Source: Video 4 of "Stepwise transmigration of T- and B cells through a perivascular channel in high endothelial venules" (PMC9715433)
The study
The authors use intravital confocal microscopy of the surgically exposed popliteal lymph node in living, anaesthetised mice to follow lymphocytes at high endothelial venules, whose wall has an endothelial layer and an outer sheath of fibroblastic reticular cells (FRCs).

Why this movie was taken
It follows T cells at the FRC layer under steady-state conditions. T cells from actin-GFP mice (green) were injected intravenously into an actin-DsRed mouse, whose venule endothelial cells are strongly fluorescent (red in the caption, labelled magenta in the frames). Footpad-injected anti-ER-TR7 antibody (blue) marks matrix made by FRCs. Three panels show XY, ZY and XZ views with crosshairs; the bottom-right panel is the key, which names the numbered T cell. Lumen and parenchyma are labelled. Stacks of 22 planes, 2 µm apart, were taken every minute; the printed clock runs from 56 to 142 min and may skip. Scale bar length is not stated for this video (10 µm in the related figure).

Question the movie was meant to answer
Where are individual T cells relative to the FRC layer over time, and where, if anywhere, do they cross it?

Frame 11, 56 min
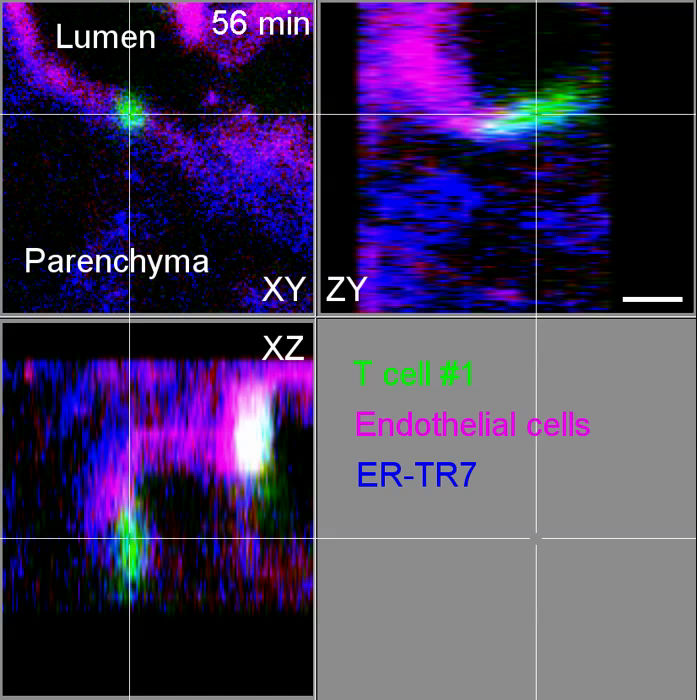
A high endothelial venule is the lymph node's entry gate for blood-borne lymphocytes, and here T cell #1 sits in its wall, apparently not yet free in the parenchyma. From other work, naive T cells are captured by L-selectin binding to endothelial addressins, arrest through CCR7 and LFA-1, and squeeze between or through the tall endothelial cells. They must then pass the basement membrane and the sheath of FRCs, contractile stromal cells that secrete the ER-TR7 matrix. The movie asks how long T cells stay inside that second barrier, and where they get through it.

In all three views, T cell #1 lies in line with the curved wall rather than beyond it. The side view shows it flattened along the border of the lumen, overlapping ER-TR7 signal, as expected for a cell held against the FRC layer. Part of its length in depth is optical blur, so whether it is within the endothelium or just beneath it is unresolved. ER-TR7 also extends into the parenchyma, probably as the FRC network that T cells crawl along after exit. The saturated overlap of signals across the lumen may be other T cells in the wall, but cannot be read as a crossing.

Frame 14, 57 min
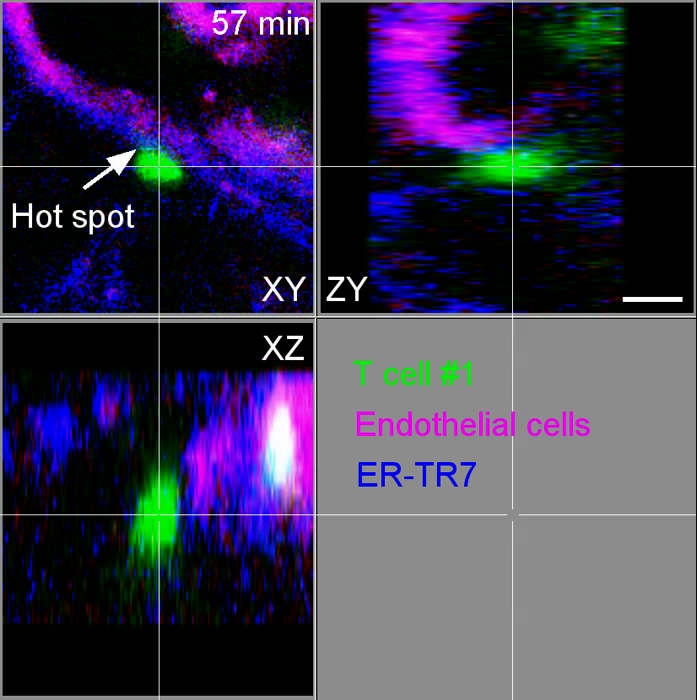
T cell #1 has probably crossed the FRC sheath and entered the parenchyma. Within a minute it goes from lying within the wall to sitting against its outer face, about one scale-bar length away and with little ER-TR7 overlap. The side views agree: the cell is beyond the endothelium in ZY and separated from the wall in XZ. Those sections follow the cell, so the altered wall outline is not remodelling.

The passage itself fell between stacks, but its speed suggests that the T cell squeezed through an existing gap between FRCs rather than digesting matrix. Actin-driven deformation probably carried it through. Its fuller profile, nearly twice the area in XY, fits a flattened cell released from confinement, although a different level of the cell may also be in section. No clear hole in ER-TR7 remains at the exit, so any gap is either below resolution or closed again.

The authors mark this exit a "hot spot", implying preferred use, but one T cell cannot show that; others must leave at the same place.

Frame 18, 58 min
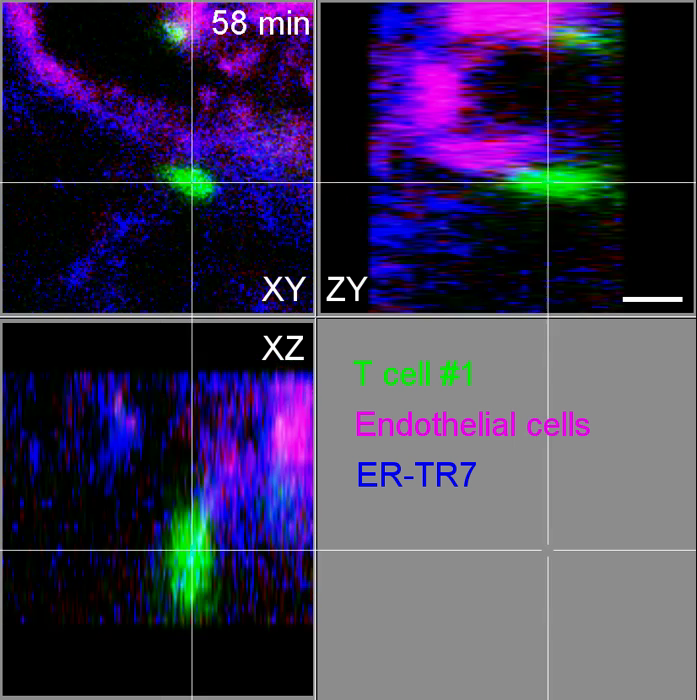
T cell #1 is now crawling away from its exit site along the outer face of the venule, rather than heading straight into the parenchyma. It has moved both sideways along the wall and in depth. Taking the bar as 10 µm, that is roughly 8–9 µm in a minute, near the speed known for naive T cells inside lymph nodes, though some tissue drift may contribute.

The cell is elongated, with a thin, dimmer tail trailing back toward the hot spot, as expected for an actin-driven front pulling a contracting rear. It stays outside the endothelium but close to the wall in the side view, and some ER-TR7 signal overlaps it in XZ. It is therefore probably using perivascular FRC surfaces as a track, where chemokines such as CCL21 could sustain motility.

Not returning to the wall supports a completed exit, but the overlap, within depth blur, means a last contact with the sheath cannot be excluded.

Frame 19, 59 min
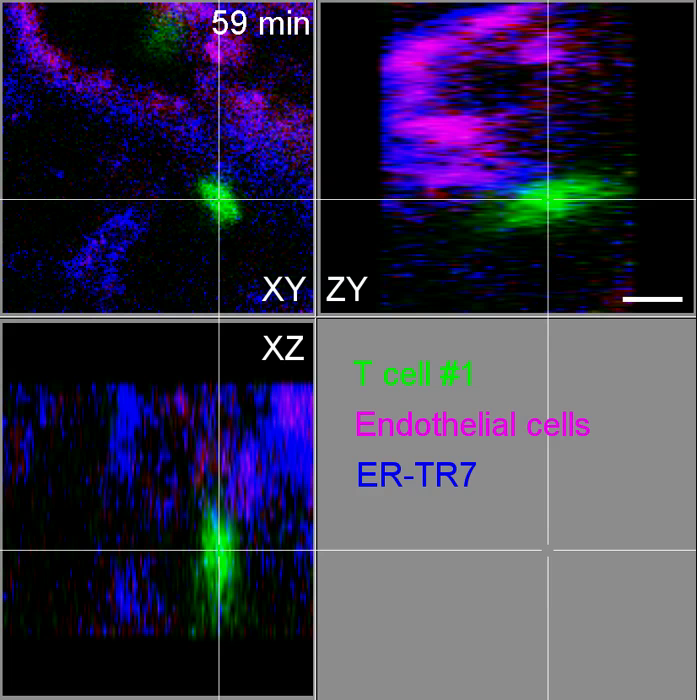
T cell #1 keeps crawling through the perivascular parenchyma and has turned slightly away from the venule, which strengthens the case for a completed exit. It moves about 5–6 µm in this minute, taking the bar as 10 µm, somewhat slower than before. The wall and the neighbouring ER-TR7 strand stay nearly in place, so most of this is migration rather than tissue drift.

The cell has drawn in its trailing tail and points its long axis obliquely away from the wall, as expected when myosin-driven contraction retracts the rear and the actin-rich front sets a new direction. Less ER-TR7 signal overlaps it in XZ, weakening the idea of lingering contact with the sheath, although in ZY it still lies close beneath the wall.

It has not joined the separate parenchymal ER-TR7 strand, so its guidance is unresolved; finer FRC processes below detection could still support it. No other T cell visibly crosses the sheath.

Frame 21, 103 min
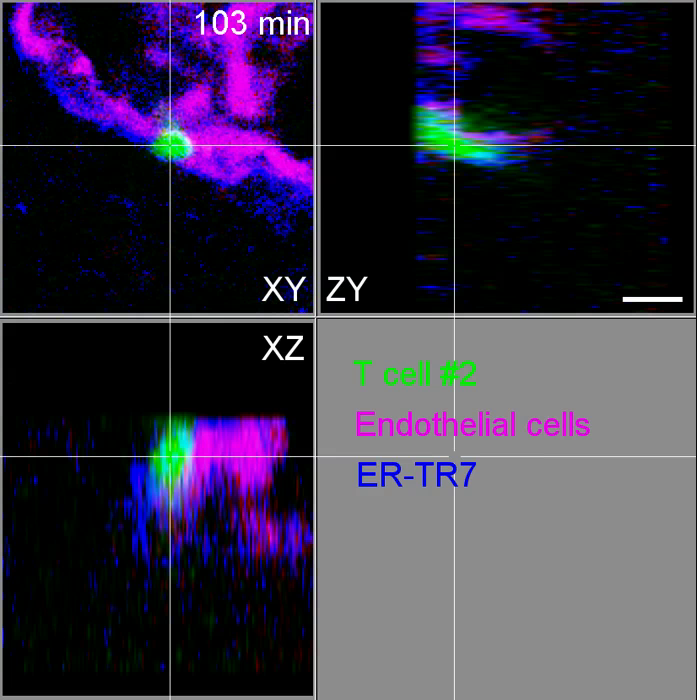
T cell #2 now shows the stage T cell #1 had left: it lies in the outer part of the venule wall, probably between the endothelium and the FRC sheath or already within the sheath. In XY its inner side abuts endothelial cells, with only sparse ER-TR7 toward the parenchyma. In ZY it stretches along the wall with ER-TR7 overlap, and in XZ it has endothelium on one side and ER-TR7 on the other. In other live imaging, lymphocytes past the endothelium must make a second passage, through basement membrane and pericyte layer [PMC6581778], so the FRC layer is probably such a checkpoint. Depth blur, and its place at the top of the stack, leave its exact layer open.

T cell #1 was last seen at 60 min, rounder and a further 6–7 µm away if the bar is 10 µm, consistent with completed exit. The ZY section then also cut another T cell pressed against the endothelium.

The clock skips 43 min and a shallower plane is shown, so the brighter wall is not remodelling. The venule keeps its place in the views, which puts #2 about 10 µm shallower than the exit marked for T cell #1 and about 6 µm along the wall from it: on the same stretch, but not yet at that spot.

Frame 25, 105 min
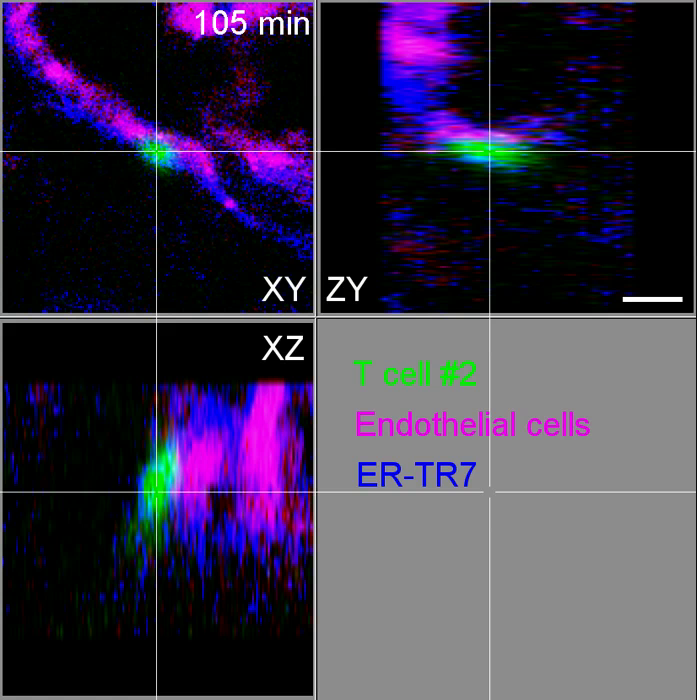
T cell #2 is crawling within the outer venule wall toward the depth where T cell #1 left, and may have begun to pass the FRC sheath. Over two minutes it advances about 5–7 µm, mostly deeper, if the bar is 10 µm, a size that fits the known stack thickness. That brings it from about 12 µm to about 5 µm from the earlier marked exit. It is slower than T cell #1 after its exit, as expected for a cell confined against or within a barrier.

The cell first stretches along the wall at 104 min, then tilts away from it in XZ, with ER-TR7 overlap mainly on its endothelial side and little on its parenchymal side. In XY, though, its ER-TR7 overlap is the strongest so far, so it is probably still held in the sheath while actin-driven protrusion begins to push it outward. Blur and the changing section leave crossing unproven; it could still be sliding within the FRC layer.

The wall now seems to split because a deeper plane is shown, where an ER-TR7 strand leaves the endothelium, probably FRC sheath or process. #2 has not joined it.

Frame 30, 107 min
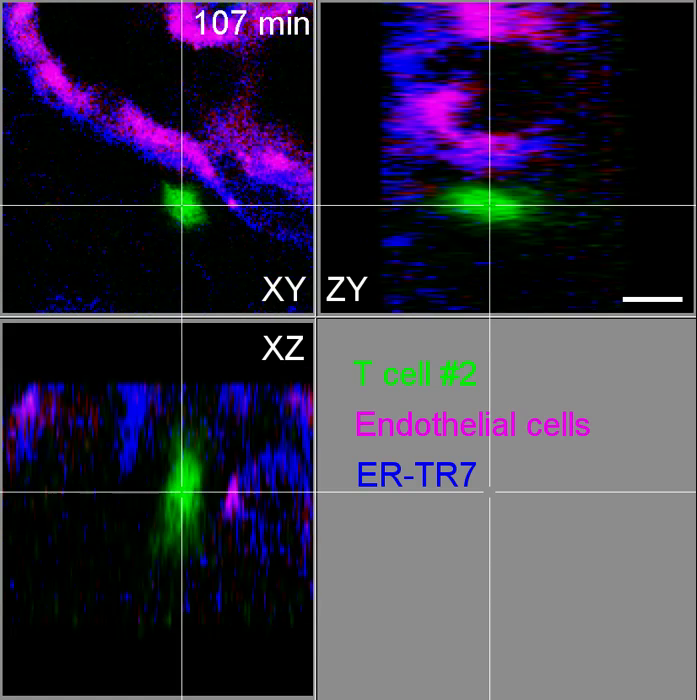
T cell #2 has now left the FRC sheath for the parenchyma, which supports the earlier suspicion that it was starting to cross at 105 min. By 106 min the cell is compact and sits against the outer face of the wall, and its ER-TR7 overlap has largely gone. By 107 min a dark gap separates it from endothelium and sheath in XY and ZY. It moves about 4–6 µm each minute within the XY plane, if the bar is 10 µm, while the wall stays nearly in place, so this is migration rather than drift.

The passage took roughly a minute and left no visible hole in ER-TR7. As with T cell #1, this fits squeezing through a small or pre-existing gap rather than degrading matrix. The cell becomes angular and elongated away from the wall, probably as actin-driven crawling resumes. It has not joined the neighbouring ER-TR7 strand.

The authors mark this exit too as a hot spot, and it lies about 5 µm from the one marked for T cell #1, less than a cell length. The two cells came to this zone from opposite sides, #1 from deeper and #2 from shallower in the wall. That strengthens the idea of a preferred exit, but two exits cannot exclude chance.

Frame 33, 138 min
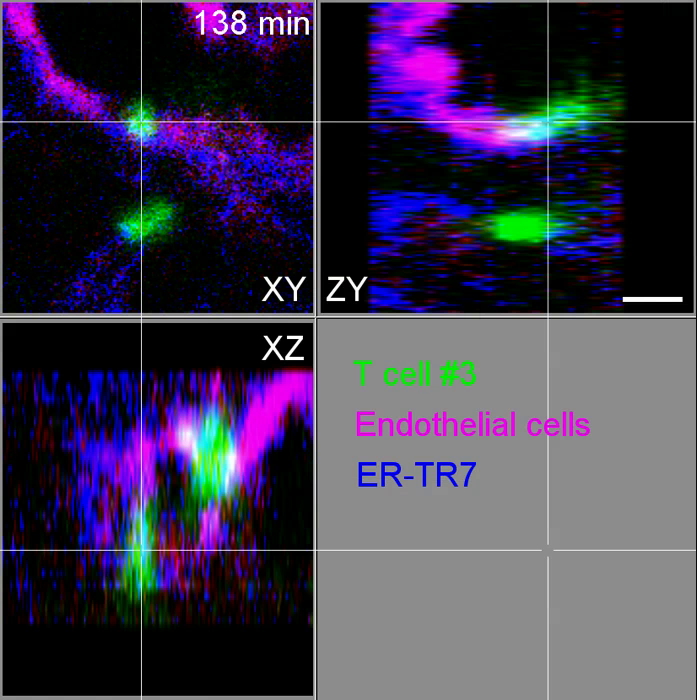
T cell #3 now occupies the venule wall, probably at the endothelium–FRC sheath boundary, and within about 3 µm of where T cell #1 sat at 56 min if the bar is 10 µm. Two T cells thus wait, 82 min apart, at nearly the same place in the wall. In XY #3 fills a stretch of wall between endothelial segments. In ZY it is stretched along the curved wall, overlapping endothelial signal at one end and ER-TR7 nearer its middle, as expected for a cell crawling beneath endothelium before finding a gap. Depth blur leaves its layer open. XZ also cuts a second T cell embedded among endothelial cells, so several may share this segment.

T cell #2 did not head away from the venule as its shape at 107 min suggested. By 109 min it had slid to a shallower depth and closer to the wall, yet stayed outside with little ER-TR7 overlap, supporting completed exit.

The clock then skips 29 min to a deeper plane, so the weaker wall is not remodelling. Another parenchymal T cell touches an ER-TR7 strand, consistent with FRC guidance, but one time point cannot show crawling.

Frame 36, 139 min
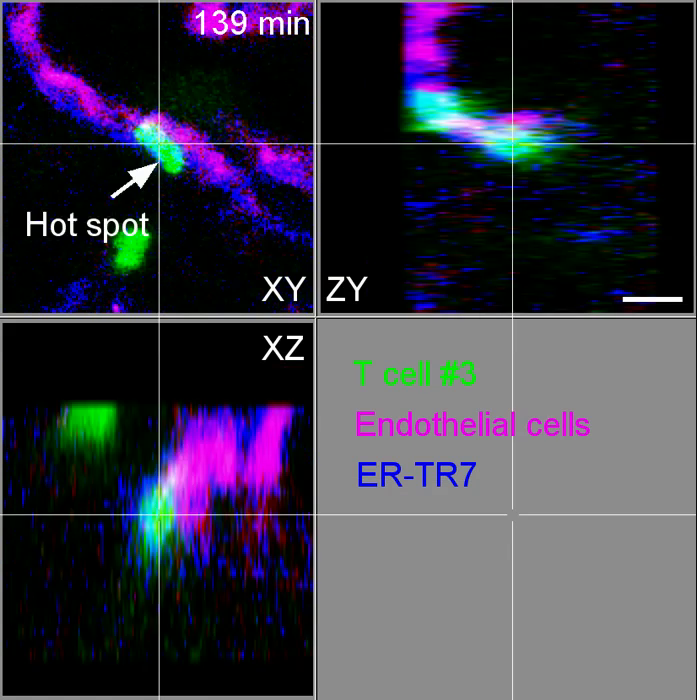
T cell #3 appears to be caught midway through the FRC sheath, the step that fell between stacks for T cell #1. In XY it stretches to about 11 µm, twice its profile a minute earlier, obliquely through the outer wall. One end overlaps endothelium and ER-TR7, its middle mostly ER-TR7, and its outer third is nearly free of both. That order suggests an actin-driven front already through while the rear remains held in the sheath. No waist marks a tight gap, but the bright cell signal could hide one.

The side views are more cautious. In XZ, ER-TR7 overlaps its parenchymal side, so part of the cell probably remains within the sheath, and in ZY it bulges outward only slightly. The long profile in ZY is two T cells: a second one lies end to end with #3 in the shallower wall, overlapping ER-TR7. The shallower plane explains the sharper wall, and blur could exaggerate the overlap.

#3 reached this point by moving about 5 µm sideways and 6 µm shallower. The authors mark a hot spot here too, at the same depth as T cell #1's and within about 5 µm of both earlier marks, so a third cell uses this small zone. The parenchymal T cell seen before now lies farther from the wall, consistent with crawling inward.

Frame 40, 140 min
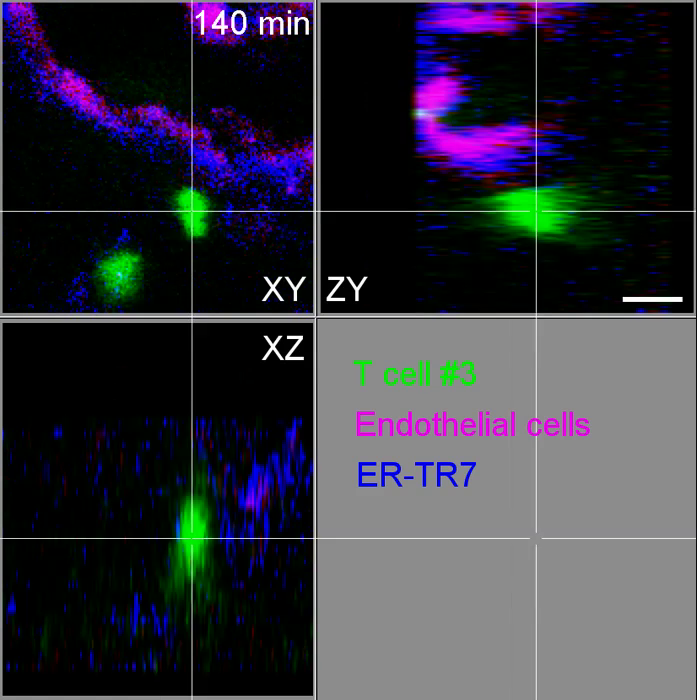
T cell #3 has completed its passage through the FRC sheath and is now free in the perivascular parenchyma, supporting the reading that it was caught mid-crossing at 139 min. A dark gap separates it from endothelium and ER-TR7 in both XY and ZY, and XZ shows almost no ER-TR7 overlap.

It moves about 13 µm in XY and 4 µm deeper in one minute, if the bar is 10 µm, while the wall stays nearly in place. That is more than twice T cell #2's exit step but only slightly beyond T cell #1's, roughly 11 µm, so fast departure is shared by two of the three. The rear was probably released quickly and actin-driven crawling followed. The cell remains elongated, broadly away from the wall. Its depth stretch is partly blur. ER-TR7 still lines the wall facing it, but the deeper plane prevents inspection of the exit site for a gap.

The neighbouring parenchymal T cell, if the same one, is rounder and touches an ER-TR7 strand, again compatible with FRC guidance. #3 has not joined a visible strand.

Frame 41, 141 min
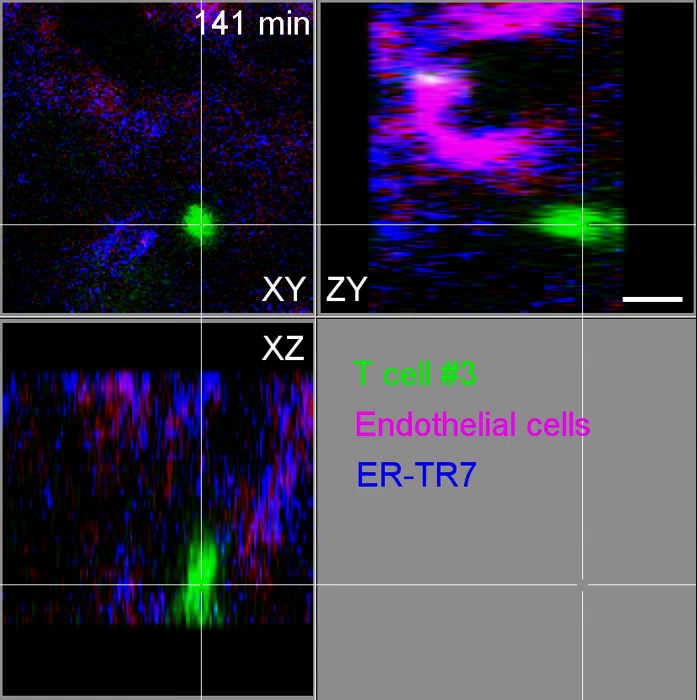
T cell #3 keeps crawling through the perivascular parenchyma, now mostly deeper along the venule's flank, which supports a completed exit. Taking the bar as 10 µm, it moves about 8 µm in depth but only about 3 µm sideways in this minute. The endothelial outline in ZY stays roughly in place even though the imaged stack shifts, so most of this is probably migration, slower than in the exit minute.

The cell looks rounder in XY but remains stretched in depth, probably because its crawling axis is seen nearly end-on; blur and the stack's lower limit obscure its full shape. The wall fades because this plane is deeper, so it has not been remodelled.

In XZ the cell tilts roughly parallel to a nearby ER-TR7-rich band, with only specks of overlap. Guidance by FRC surfaces is possible, but it has not joined the distinct parenchymal strand beside it. The neighbouring T cell is almost out of plane, so its progress cannot be judged.

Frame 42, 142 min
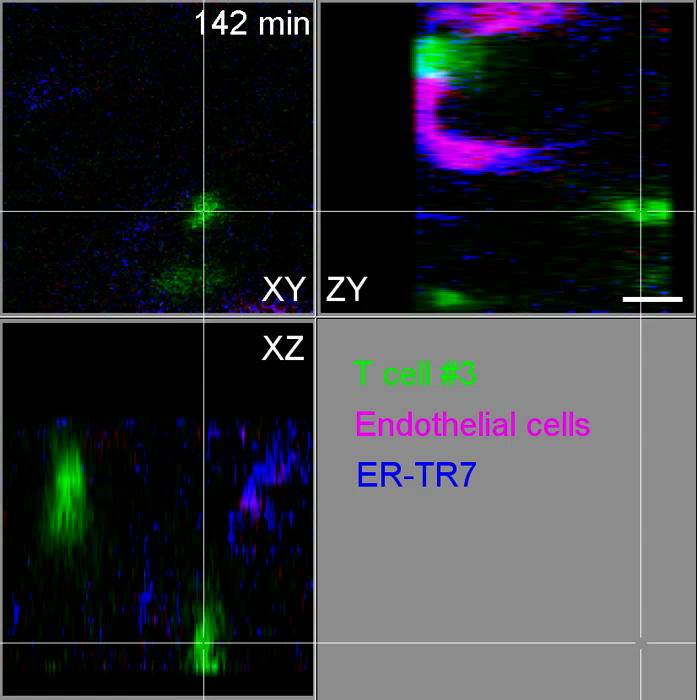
T cell #3 keeps crawling through the parenchyma, deeper along the venule's flank, so its exit holds for another minute. Taking the bar as 10 µm, it moves roughly 10 µm in depth and only about 2 µm sideways. The endothelial outline stays in place in ZY although the imaged stack reaches deeper, and the cell's shallower end moves too, so this is mostly migration. Its leading end is cut off by the stack limit, and it now has little ER-TR7 nearby, but weak signal at this depth cannot exclude FRC guidance.

Traffic continues behind it: at the shallow edge of the stack another T cell fills a break in the endothelial outline and borders the lumen. It lies between endothelial segments and overlaps them only at one end, so it may be crossing or lodged in the wall.

Across the movie, three T cells pass the sheath within about a minute or two, at marks that lie within about 5 µm of one another, favouring brief passage through a small shared zone. Whether they use one gap remains unresolved at this depth blur.

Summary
High endothelial venules admit blood-borne lymphocytes through two barriers, endothelium and an outer FRC sheath. From other work, selectins, CCR7 and integrins bring T cells into the wall; those steps are not seen here. The movie follows three T cells through the outer barrier. T cell #1 lies in the wall at 56 min, is outside by 57 min, and crawls along the outer face before turning away by 59–60 min. T cell #2 occupies the outer wall at 103 min, crawls deeper and tilts outward by 105 min, is outside at 106 min, and is separated by a dark gap at 107 min; by 109 min it has moved back near the wall without re-entering. T cell #3 is in the wall at 138 min, straddles the sheath at 139 min, is free at 140 min, and crawls deeper until 142 min. While in the wall these cells overlap ER-TR7; outside, they largely lose it. Actin-driven squeezing through gaps probably explains this. The clock skips leave each cell's earlier residence unseen.

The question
Largely answered for these three cells. T cells are seen first in the wall, overlapping or bordering ER-TR7, then beyond it. Crossings fall at 56–57 min (#1), about 105–106 min (#2) and 138–140 min (#3); 139 min is the only frame that catches a cell apparently midway, with endothelium and ER-TR7 on its rear and its front free, and its side views are cautious. The marked exits lie within about 5 µm of one another in three dimensions, taking the bar as 10 µm, which the 2 µm plane spacing supports; the venule itself stays registered to about 3 µm. The cells converge on this zone from both sides: #1 and #3 sit at nearly the same deeper wall position before leaving, while #2 comes from shallower. That supports a local exit zone smaller than a cell length, but depth blur, one-minute sampling and three selected cells cannot prove one shared gap or a statistical preference.

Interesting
1. The ER-TR7 layer shows no lasting hole after these exits, and #1 and #3 make their largest steps (about 11 and 13 µm) on leaving. T cells may use small or elastic FRC gaps that reclose, although no narrowed waist is resolved in #3. Confidence is moderate for rapid passage, low for gap mechanics. Faster imaging with an FRC-membrane reporter, with and without inhibited FRC contractility, would test this.

2. T cells can stay perivascular after crossing: #1 first follows the outer face, #2 moves back toward the wall, and #3 travels down the flank. Perivascular chemokine or fine FRC processes may hold them there. Confidence is moderate for the behaviour, low for the cause. Tracking CCR7-deficient and control T cells along labelled FRCs would help.

3. Other T cells appear in the wall while the followed cells cross or after they leave (60, 138, 139, 142 min); at 139 min one lies end to end with #3. Endothelial entry sites may align with sheath exits, or traffic may simply be heavy. Confidence is low. Mapping many complete tracks against randomised wall positions would separate these.

